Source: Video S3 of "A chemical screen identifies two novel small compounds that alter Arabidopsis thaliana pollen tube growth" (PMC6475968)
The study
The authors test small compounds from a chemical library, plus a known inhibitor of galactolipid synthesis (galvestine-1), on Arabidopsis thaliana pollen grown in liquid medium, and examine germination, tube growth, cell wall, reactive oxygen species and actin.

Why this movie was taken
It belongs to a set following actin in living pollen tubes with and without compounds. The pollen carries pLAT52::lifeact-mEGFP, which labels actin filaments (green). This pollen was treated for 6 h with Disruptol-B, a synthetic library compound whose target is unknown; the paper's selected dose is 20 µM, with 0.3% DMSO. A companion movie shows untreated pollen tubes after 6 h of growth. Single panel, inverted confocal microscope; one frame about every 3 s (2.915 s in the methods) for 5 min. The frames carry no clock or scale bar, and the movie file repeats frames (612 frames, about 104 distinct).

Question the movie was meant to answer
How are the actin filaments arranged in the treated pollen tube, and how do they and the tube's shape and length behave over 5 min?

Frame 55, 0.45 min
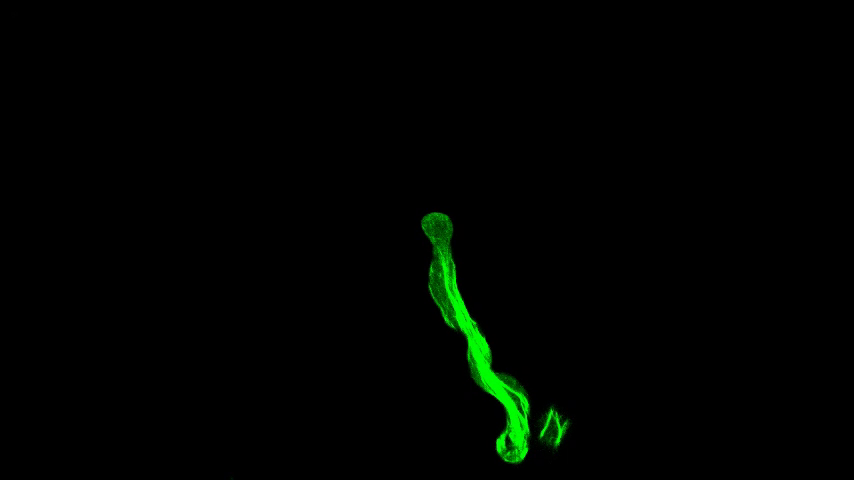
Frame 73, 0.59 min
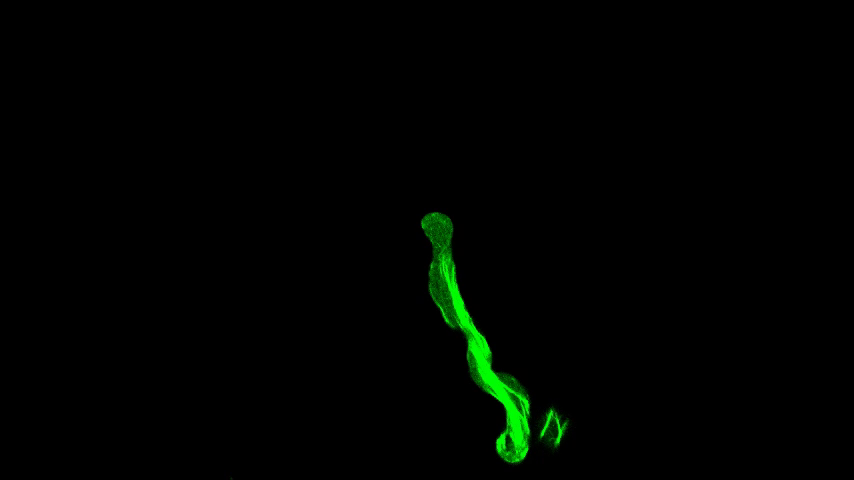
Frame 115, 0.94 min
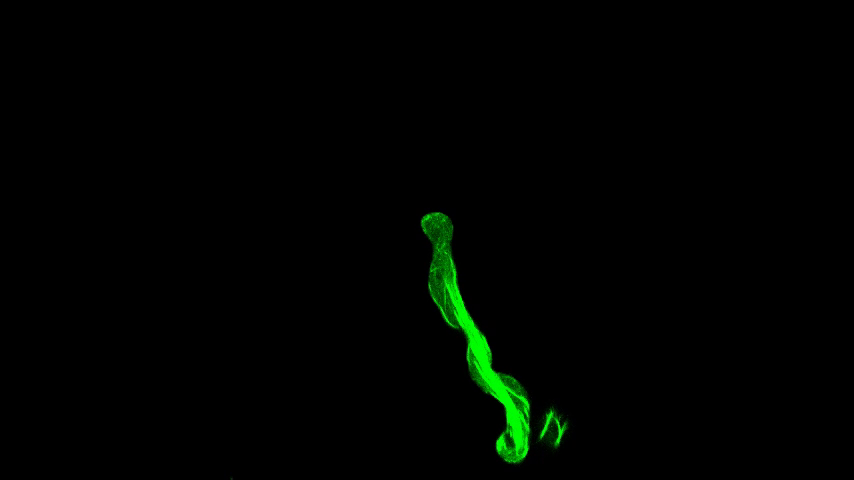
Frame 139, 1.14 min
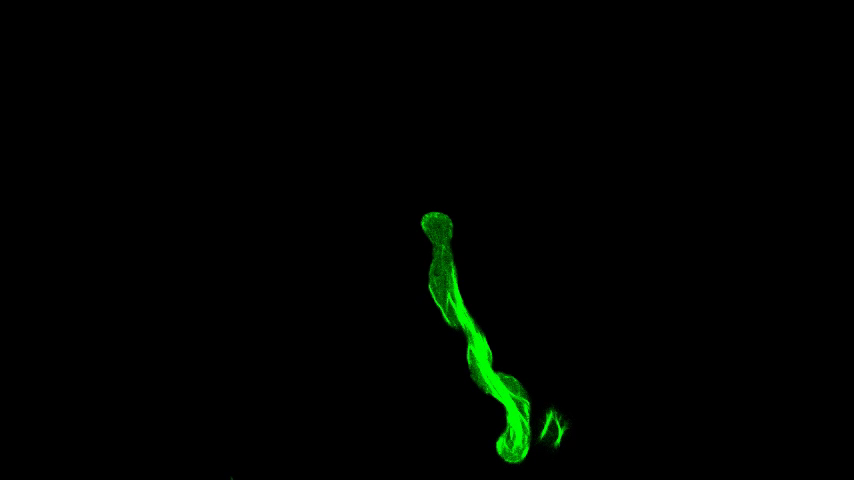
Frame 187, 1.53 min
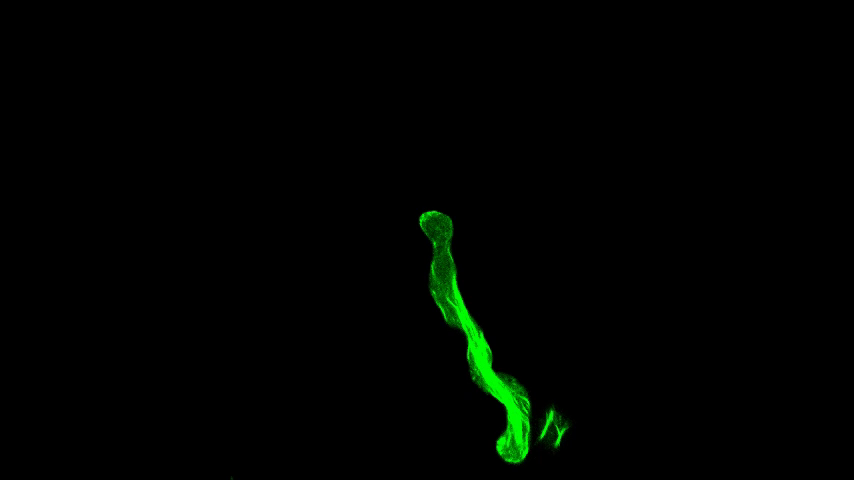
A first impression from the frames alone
Cortical F-actin becomes asymmetric before the growing shoulder clearly protrudes. Seen: specks and a brighter rim lie on the future growing shoulder from about 0.6-1.0 min. A clear outward bulge follows only at about 1.3-1.5 min, when the asymmetry reaches about one and a half fold. A creep of 2-3% of the dome width overlaps the early period. Known: apical membrane-derived actin filaments in pollen tubes are linked to secretion and turning. Inference: cortical F-actin may mark or help choose the new growth site instead of only following the expanding membrane.

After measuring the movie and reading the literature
Actin gathers where a stalled pollen tube regrows
In one drug-treated pollen tube with a swollen, nearly stalled tip, actin became lopsided about half a minute before fast growth broke out on that side, but that side was already creeping outward at about the same time, so the actin cannot be said to come first.

The tests that would decide cause are missing: this is one restart in one tube, with no ROP, membrane or volume marker, one focal plane and no actin perturbation. Neither of the two other movies contains a restart.

The tube, treated with Disruptol-B, starts with a rounded, almost stalled dome and then grows fast from its left shoulder. The first reader proposed that actin became lopsided towards that shoulder before it bulged, and might choose the site.

The lopsidedness is seen. The left-to-right rim ratio rises from 0.97 at 0-0.6 min to 1.25 at 0.6-1.2 min and peaks near 1.6-1.7 at about 1.55 min. The pattern of actin comes to match the later pattern of growth, from no match at the start to r = 0.6 by 1 min and 0.9 by 1.5 min, and a crescent is visible. Drift, bleaching and saturation do not explain it. It is strongest 2-6 pixels below the edge, as expected of the apical actin fringe.

The order is unresolved. The shoulder is not waiting: its edge creeps at about 1.2 px/min while the other side is still. Over 54 analysis settings the creep starts at a median of 0.73 min, the ratio at 0.83 and brightening of the left rim at 1.12. Creep precedes left-rim brightening in 48 of 54 settings, but against the ratio it is earlier in 36, tied in 3 and later in 15, and sub-sectors disagree. Early on the ratio changes largely because the right side dims. One lag measure favours an actin lead of 6-12 frames before 2 min. Actin therefore leads the fast phase, from about 1.25 min, but not demonstrably the first movement.

Controls urge caution. The untreated tube shows such asymmetry in a quarter of frames without a consistent lead, and a tube that never grows drifts from 1.34 to 0.86.

The best reading is reassembly of the actin fringe on a shoulder already starting to expand, followed by fast tip growth. The paper already marks one-sided fringe accumulation, links fringe instability to winding, apparently shows this tube at five coarse times, and shows its ROP reporter swinging round a swollen dome before growth restarts. Active ROP1 and vesicles are known to move to the future growth site before turning, and slow bulging slightly before vesicle accumulation is known at germination. Only the fine timing is left as new, and it needs many restarts.

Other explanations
1) Actin marks or chooses the site first and movement follows (first reader). For: asymmetry precedes the fast phase; in 20 of 54 (90-120 deg) and 28 of 54 (120-150 deg) settings the ratio leads the creep. Against: left-rim brightness lags the creep in 48 of 54 settings; early ratio is largely dimming opposite; no clear lead-lag peak within the pause. About 0.2; not excluded.
2) Ordinary wandering of tip actin that happened to match the growth side. For: similar excursions in the untreated tube and in a tube that never grew; n = 1. Against: gradual build-up with a rising match to the growth map. About 0.13.
3) Thickness, focus or cytosolic Lifeact-GFP redistribution. For: one channel, one plane, asymmetry deeper than the outer rim. Against: sharp edges, steady shank, crescent with bright texture. About 0.07; cannot be tested without a volume marker.

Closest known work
Nearest: PMC5698331 (opened, passages): active ROP1 and exocytic vesicles redistribute to the future growth site before pollen tubes turn; ROP1 acts on exocytosis through apical F-actin; growth often slows just before turning. Same logic and CRIB4 reporter family; differs in following ROP1 and vesicles in guidance, not Lifeact in a drug-swollen dome.
PMC4404733 (opened, passages): germinating Arabidopsis pollen bulges slowly, vesicles accumulate slightly later, then rapid tip growth. Same two-phase course; differs in being germination, with Lifeact opposite the future site beforehand (35 of 38 grains).
PMC7744591 (opened, passages): review; says actin reorganisation in guided turning remains to be documented; cites Qu 2017 on apical actin, growth and turning (not opened).
PMC2684639 (opened, passages): Lifeact-mEGFP shows dynamic apical F-actin; no lead over direction in passages read.
PMC6258422 (abstract only): formins and membrane-originated apical actin.
Left as new: only the fine timing of actin against edge creep at one restart, and that is unresolved.

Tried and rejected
Threshold edges at 15, 25 and 40 grey levels and a half-maximum edge give the same creep. Drift, bleaching and saturation rejected. Lead-lag correlation within the pause has no usable peak. A second lag measure favours an actin lead of 6-12 frames for t<2 min (r 0.44-0.53) in the main movie; after 2 min r is about 0.6 across lags -6 to +6, separating nothing; in the untreated tube the same measure is negative at short lags and positive only at 9-12 frames. The turn-rate measure was set aside because the axis angle lags growth. My earlier statement that creep clearly precedes actin did not survive the settings grid for the ratio and was withdrawn. A check used a wrong crop. The last S2 image resembles its first (possible loop) and was not relied on.

